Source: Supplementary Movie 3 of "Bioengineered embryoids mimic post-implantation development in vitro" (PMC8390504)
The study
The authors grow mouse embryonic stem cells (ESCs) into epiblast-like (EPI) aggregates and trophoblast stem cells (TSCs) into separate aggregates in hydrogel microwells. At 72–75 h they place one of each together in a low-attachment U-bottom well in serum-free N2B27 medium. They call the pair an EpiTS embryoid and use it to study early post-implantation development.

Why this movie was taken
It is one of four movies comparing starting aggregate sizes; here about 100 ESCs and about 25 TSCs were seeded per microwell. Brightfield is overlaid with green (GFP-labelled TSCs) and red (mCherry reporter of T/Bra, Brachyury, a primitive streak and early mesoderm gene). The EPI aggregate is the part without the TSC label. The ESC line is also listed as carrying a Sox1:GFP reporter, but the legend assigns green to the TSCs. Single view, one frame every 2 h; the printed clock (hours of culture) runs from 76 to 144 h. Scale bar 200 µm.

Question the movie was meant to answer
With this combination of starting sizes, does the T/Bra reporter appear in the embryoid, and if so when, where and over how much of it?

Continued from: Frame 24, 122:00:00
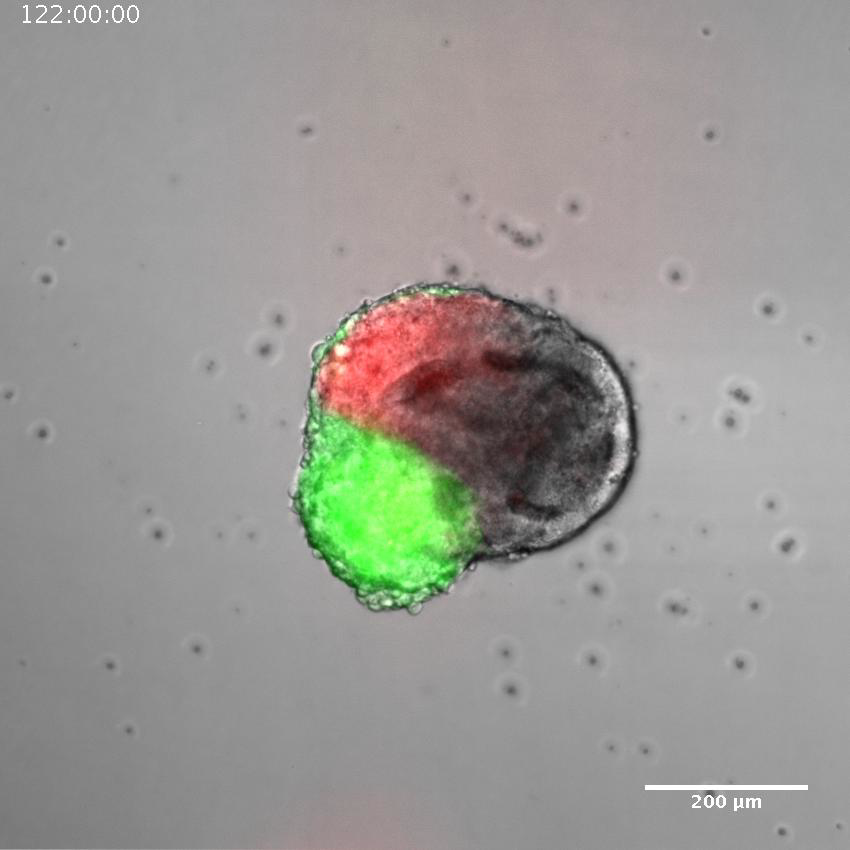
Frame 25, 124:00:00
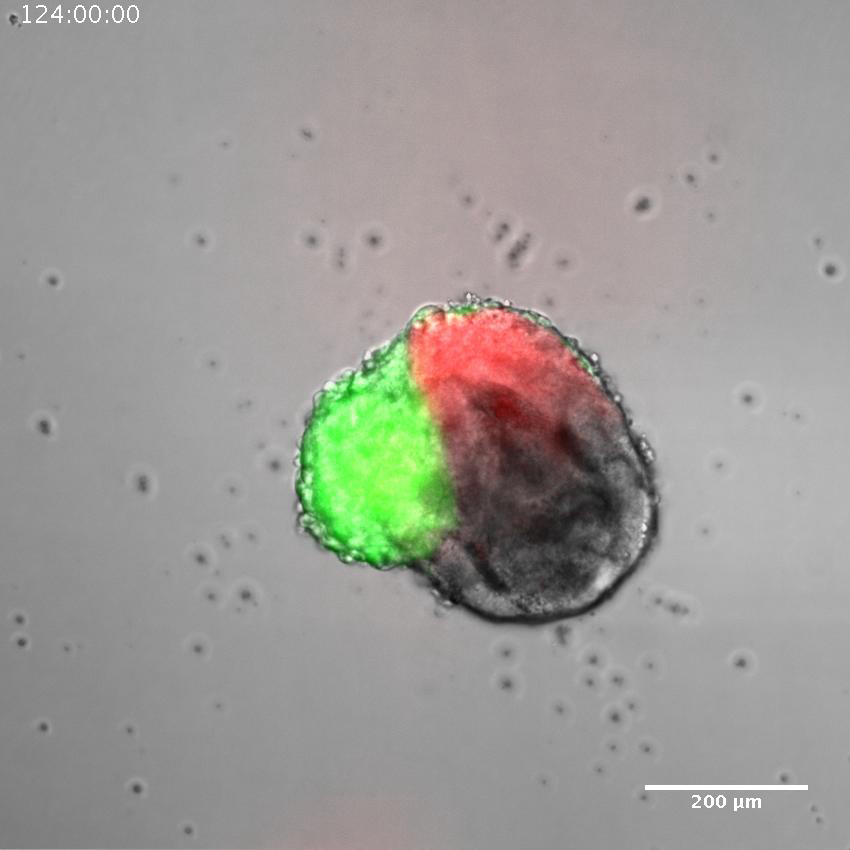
The EPI cells extend strong T/Bra reporter expression further along the flank, so recruitment or reporter accumulation seems to have resumed after the hold at 122 h. Bright mCherry now runs roughly 250 µm from the TSC contact, into epithelium where it was fading before, while the background barely changes. The pair has also rolled by about 45°, probably passively, and this may show the domain more broadside, so some of the apparent growth could be viewpoint.

T/Bra still drops sharply towards the core and gradually along the contact, and the far epithelium stays almost grey. The bias to one end thus survives the roll. The TSC contact also looks longer, but the T/Bra response does not spread along it equally, which again suggests that contact alone does not set the pattern; Wnt-Nodal feedback among EPI cells could explain spread along the flank. The thin GFP-labelled coat persists there, and T/Bra cells show no visible invasion of the TSC compartment.

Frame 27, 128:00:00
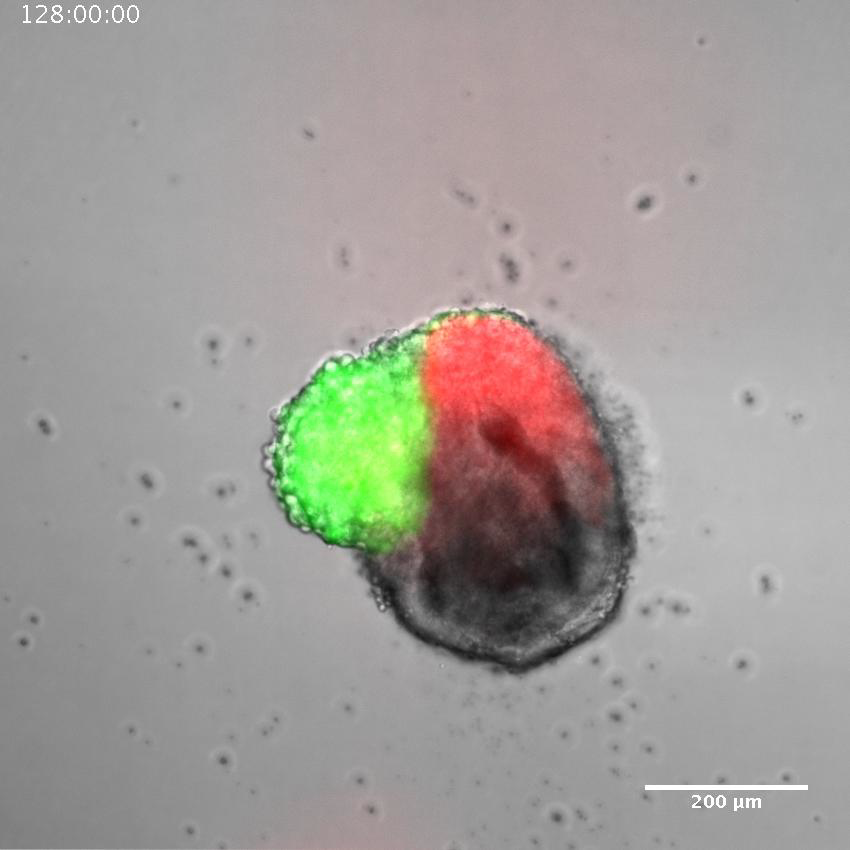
The EPI cells keep extending T/Bra along the flank while the compartment grows longer. The mCherry front advances by roughly 25-50 µm over four hours, and the part already positive brightens. The background barely changes, and the pair turns only slightly, so viewpoint explains less of this spread than it did at 124 h. Weaker signal also strengthens in the EPI half of the TSC contact beyond the bright patch, though overlying T/Bra cells could contribute. The far pole stays nearly grey, so the pattern remains polarised.

The EPI compartment lengthens by about 7%, to roughly 445 µm, while its greatest width stays near 320 µm, and a blunter point forms at the T/Bra-low pole. Its profile enlarges by a similar amount, so directed growth fits better than narrowing by cell rearrangement; slow rolling could still contribute. No individual migrating cells are resolved.

TSC contact length is stable, so T/Bra spreads without a wider interface, consistent with relay among EPI cells. Shed material, probably dead cells, accumulates again beside the T/Bra flank, where the GFP-labelled coat becomes hard to follow.

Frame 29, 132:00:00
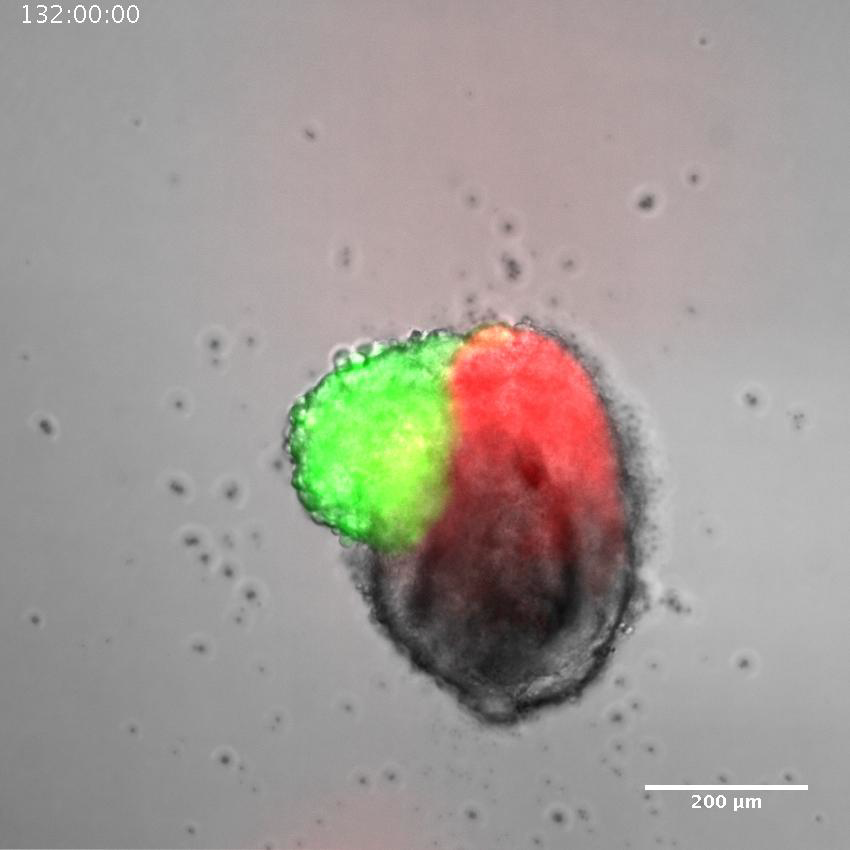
The EPI compartment keeps lengthening along its T/Bra-high to T/Bra-low axis, by about 10% (roughly 445 to 490 µm), with its width unchanged near 320 µm. Its T/Bra-low pole draws out into a small nipple-like tip, progressively over the four hours, which makes rolling alone a weaker explanation. Local growth, cell rearrangement or outward pushing by the core could contribute. In gastruloids, elongation occurs at the T/Bra-positive end (PMC5702072), so this tip should not be equated with posterior axial extension.

T/Bra brightens, and its flank front moves about 40-50 µm farther from the TSC-side end, roughly in proportion to the longer tissue, so stretching or growth of the positive epithelium may explain much of the advance along the flank. The area of strong signal, however, enlarges by about a third while the EPI profile grows by only a tenth, so recruitment or reporter build-up also adds to it, including across the width of the compartment. The far pole remains nearly grey.

On the T/Bra flank, the GFP-labelled coat now appears as a compact double-signal patch beside the TSC junction. Mixed signal also increases within the TSC territory near the contact. T/Bra cells overlapping TSCs in depth is the simplest reading; movement into the TSC compartment is possible but unresolved.

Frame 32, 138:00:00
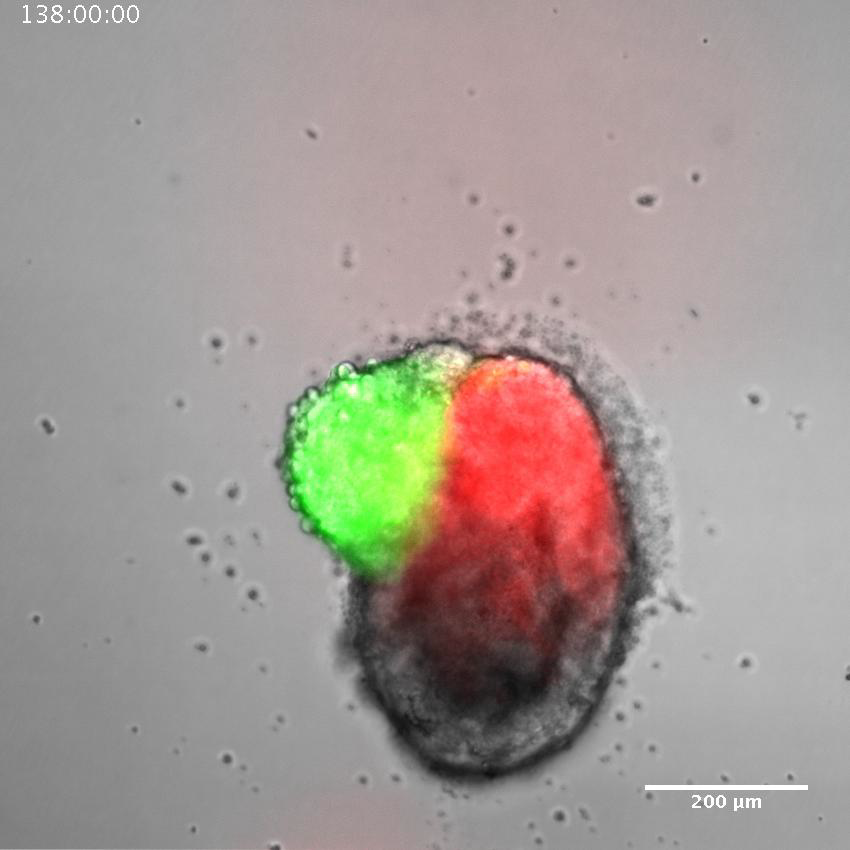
The EPI cells extend T/Bra faster than the tissue lengthens, so recruitment or delayed reporter build-up now explains the spread better than stretching. Strong mCherry reaches about 290 µm from the TSC-side end, up from 230 µm, while the EPI compartment lengthens from about 490 to 525 µm. Signal also strengthens across the width beside the TSCs and over the core, most clearly after 134 h. The far pole stays nearly grey, so polarity holds, consistent with Wnt-Nodal relay.

The nipple-like tip noted at 132 h was transient: it flattens by 136 h and is gone by 138 h, leaving a broad, rounded pole. The tissue probably absorbed it as the pole expanded, though a small roll could hide it.

At the TSC junction on the T/Bra side, a pale cluster with weak GFP appears where the double-signal patch has thinned, perhaps dying TSCs. Shed material beside the T/Bra flank thickens, suggesting continued cell loss. No T/Bra cells visibly invade the TSCs.

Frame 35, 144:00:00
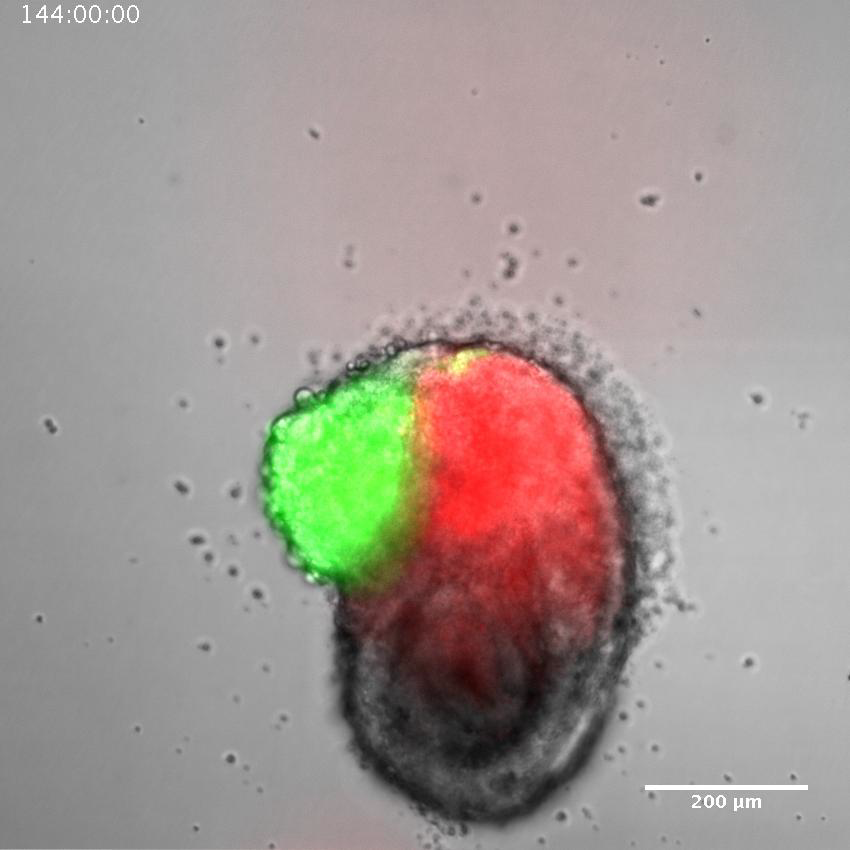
The EPI cells enlarge the T/Bra domain mainly with their growing tissue, so growth or stretching now explains much of the spread. Little changes until 140 h. The EPI compartment then lengthens from about 525 to 595 µm, and strong-to-moderate mCherry reaches roughly 325 µm along the flank, still just over half its length. The brightest region widens from about 190 to 230 µm beside the TSCs, and weaker signal crosses to the opposite flank, so recruitment or reporter build-up probably continues. The far pole remains nearly grey around a layered core.

TSCs are displaced outward and the notch on the T/Bra side fills, probably as the EPI tissue expands. Mixed signal within the TSC territory fades, favouring overlap in depth over invasion.

Over the movie, T/Bra appears at about 106-110 h in EPI cells at one end of the contact, ultimately occupying roughly half the EPI profile while staying polarised. TSC-derived signals may position it, but without an EPI-only control that is inference.

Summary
An ESC-derived EPI aggregate and a TSC aggregate adhere, fuse and form a polarised body with no axis-giving factor added to the medium. They touch narrowly at 76 h, share a broad junction by 88 h and have a nearly continuous contour by 96 h, yet remain separate compartments, probably because each cell type prefers its own kind. EPI cells form a pale, radially striated layer, probably a tall epithelium, around a dense core whose content stays unresolved. Handling, probably medium changes, moves the pair abruptly at 98 and 120 h without breaking it.

At about 106-110 h, EPI cells at one end of the TSC contact switch on T/Bra. The domain brightens and spreads along the adjoining flank through 144 h, while the far pole stays nearly grey. From about 120-124 h the EPI compartment also elongates, from about 375 µm to about 590 µm, without narrowing, so this is growth along one axis rather than thinning. In the embryo, BMP4, Wnt3 and Nodal drive such a T/Bra response. TSC signals with Wnt-Nodal relay among EPI cells could explain the pattern, but gastruloids also polarise T/Bra without extraembryonic tissue (PMC5702072), so the EPI cells may break symmetry themselves and the TSCs only bias it. No signalling was seen.

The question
Yes: T/Bra appears, and it does so on one side. No convincing reporter is present at 76-100 h (the mCherry-channel tint at 98 h covers the EPI profile and follows the background). Signal builds from about 106 h and is convincing at 110 h, in EPI epithelium at one end of the TSC contact. It covers about a tenth of the EPI profile at 110 h, nearly a fifth at 118 h, and about half at 144 h. The 118, 128 and 144 h frames show this best; the jump in brightness at 120 h coincides with handling and should not be read as a burst of expression.

The movie answers when, where and how much clearly for this embryoid, within haze and single-view limits. It cannot show how often this happens or whether TSCs cause it. Among the sister movies, one embryoid each, the 100 ESC/100 TSC pair also starts T/Bra late (about 112-116 h) on one side of the contact, while both pairs made from 25 ESCs start by about 90-98 h, on the side away from the TSCs, and spread over most of the EPI. Starting ESC number may therefore matter, but single embryoids cannot establish it.

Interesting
First, T/Bra begins on the flank where TSCs reach furthest. A thin GFP-labelled tongue lies on that flank at 102-106 h, just before or at onset, and a GFP-labelled layer coats it at 120-128 h. Uneven TSC coverage might choose the side. Confidence is moderate for the association, low for cause, and the start away from the TSCs in the smaller sister pairs argues against a simple rule; the Sox1:GFP reporter is another possible GFP source. Test with a differently coloured TSC label, 3D imaging before onset and TSCs placed asymmetrically or lacking Bmp4.

Second, the EPI profile nearly triples in area while the TSC profile about doubles, and the TSCs stop enlarging after about 130 h while the EPI tissue keeps growing. Serum-free medium may limit TSC proliferation, or TSCs may differentiate or die. Confidence in the size difference is fairly high, in the cause low. Test with EdU, cleaved caspase-3 and CDX2 staining, with and without FGF4 and heparin.

Third, the T/Bra-low pole draws out a transient tip at 128-134 h and then broadens. Local growth or core pressure could push it outward. Confidence is low because rolling could contribute. Test with light-sheet tracking, and by puncturing any cavity.

